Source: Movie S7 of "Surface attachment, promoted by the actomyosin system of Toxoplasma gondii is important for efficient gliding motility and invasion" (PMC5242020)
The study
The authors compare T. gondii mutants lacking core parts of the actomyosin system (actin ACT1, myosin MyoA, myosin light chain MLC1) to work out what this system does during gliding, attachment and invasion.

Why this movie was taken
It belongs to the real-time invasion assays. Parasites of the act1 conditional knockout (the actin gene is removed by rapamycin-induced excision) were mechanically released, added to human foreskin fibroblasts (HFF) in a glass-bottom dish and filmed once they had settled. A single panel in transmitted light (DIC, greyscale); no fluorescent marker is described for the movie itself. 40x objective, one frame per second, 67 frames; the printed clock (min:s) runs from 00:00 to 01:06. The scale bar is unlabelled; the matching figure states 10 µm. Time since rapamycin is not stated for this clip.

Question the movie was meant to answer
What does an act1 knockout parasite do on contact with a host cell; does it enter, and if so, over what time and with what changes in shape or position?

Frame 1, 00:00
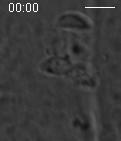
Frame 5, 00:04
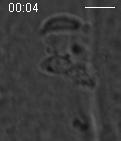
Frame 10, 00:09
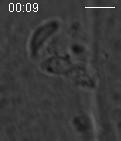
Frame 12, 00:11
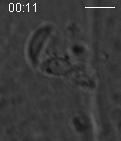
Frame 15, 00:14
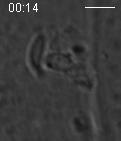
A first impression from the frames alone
One act1-excised parasite glides persistently and then probably enters without a mid-entry stall. The same cell glides along a tight arc for over 20 s at about 1-2 µm/s by the scale bar, then passes a fixed narrowing in about 20 s. Its rear slows only gradually, with no arrest as the bulky part goes through. Loss of actin would be expected to impair both steps. Residual actin is the simplest explanation, since time since rapamycin is not given. If actin were really below working levels, this would point to a force independent of the parasite's actin.

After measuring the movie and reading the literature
Actin-gene-deleted parasite glides and enters at near-normal speed
One Toxoplasma parasite whose actin gene had been cut out slid along an arc at about 1.3 µm per second, paused for some seconds, and then squeezed into a human cell in about 20 seconds without stopping, which is the event the authors themselves chose to show as their "fast invader".

What cannot be tested comes first: this clip shows one cell, with no actin measurement, no stated time after gene excision, and no nucleus or outside/inside marker. It can show behaviour, not cause.

The behaviour is as described. The parasite glides 22.6 µm in 17 s on one arc of about 10 µm radius, a mean of 1.3 µm/s; fixed debris tracked alike averages 0.13 µm per frame. It then almost stops for 5-7 s, which the first reader missed. A fainter front next extends beyond a waist that stays in place while the bright outside part shrinks. The halo of the outside part falls from 90% to 10% in 17 s without a plateau. Entry takes about 20 s by constriction, or 30 s by the authors' arrows, 0:21-0:51. On their timing the pause lies after junction formation, so 'no arrest' applies only once the body is moving through. A gradual slowing of the rear is not established.

The same measure detects a stall where there is one: in the other act1 knockout clip, S8, the halo stays level from about 80 to 220 s (frames). Thus 1 of 2 act1 knockout clips enters without stalling, as does 1 of 2 mlc1 clips, each pair labelled fast and slow by the authors. The one act1 glider opened, S5, moves at about 1.1 µm/s but rests at both ends of its film.

The source paper reports all this. The file is titled 'Example of fast penetration of act1 cKO', its stills are the 'Fast invader' row of Fig. 7d, ending with a YFP-positive cell that supports excision, and the text says entry can be rapid and circular gliding relatively normal. In Fig. 7e about half of the act1 knockout entries fall below about 60 s, the others reach 670 s.

The cause remains inferred. YFP marks the cut gene, and much protein remains at 24-48 h, so residual actin is my leading reading, about 50%; actin-independent force, the authors' view, about 30%. Against residual actin stand background-level staining by 96 h, flat invasion from 48 to 96 h and negative staining with most antibodies at 4 and 8 days. The nearest separate paper, PMC6893294, reports stalls of up to 8 min in act1 knockouts near nuclear entry; this cell differs, but is one hand-picked example. The first reader's caution about residual actin is sound and already argued in print. A true observation, but an ordinary one: it is what the movie was published to show.

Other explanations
1. Unexcised parasite: about 5%. Against: YFP-positive cell in Fig. 7d. For: the 1:06-2:00 interval is not in the movie and the panel is small.
2. Drift or flow: <2%. Against: debris nearly still, parasite follows its own curved axis.
3. Sliding under the host cell or focus change rather than entry: about 5%. Against: halo lost front to rear across a fixed waist while neighbouring debris stays in focus; authors mark the waist as tight junction. No outside/inside stain, so untested.
4. Host-driven enclosure as in MyoA-deficient parasites (PMC5101828): about 10%. Against: no protrusion or backward push seen, but 0.33 µm/px without a membrane marker could miss thin ruffles.
5. Selection: certain. The clip was chosen as the fast example and says nothing about how common this is.

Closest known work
PMC5242020 (source, opened): same cell, same statement. Nothing of the finding is left as new.
PMC6893294 (opened at passages): nearest independent-publication result; act1 cKO, mlc1 cKO and myoA KO start like wild type, then stall up to 8 min about when the nucleus reaches the junction. Differs: this one cell does not stall; but that paper is later and Fig. 7e of the source already contains many such cells.
PMC3954763 (opened at passages): about 10% of act1 KO leave trails, mostly half or full circles; act1 KO enter through a junction; the fast/slow mix of entry times (25 s to almost 10 min) is for myoA KO.
PMC5101828 (opened at passages): MyoA-deficient parasites are enclosed by host protrusions; not act1.
Drewry & Sibley 2015 (residual actin up to 5 days; source ref. 27): not found in the searches, not read; known only through the source's account.

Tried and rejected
Background-subtracted mask merged parasite and debris, replaced. Front-end speed too noisy. Row-wise width mixes in debris above row 90, used only for waist position. Halo measure first run only on this movie; rerun on S8 as positive control; bright-halo version in S8 is less clear than the dark one because contrast is reversed there. Automatic tracking of S1 has jumps up to 2.7 µm/s, so only typical values are quoted. S9 and S10 timed by eye only. My earlier wording that most act1 cKO entries are near wild type was too strong; about half is what the plot supports. S8's printed clock runs at 2 s per frame, not the stated 1 s.

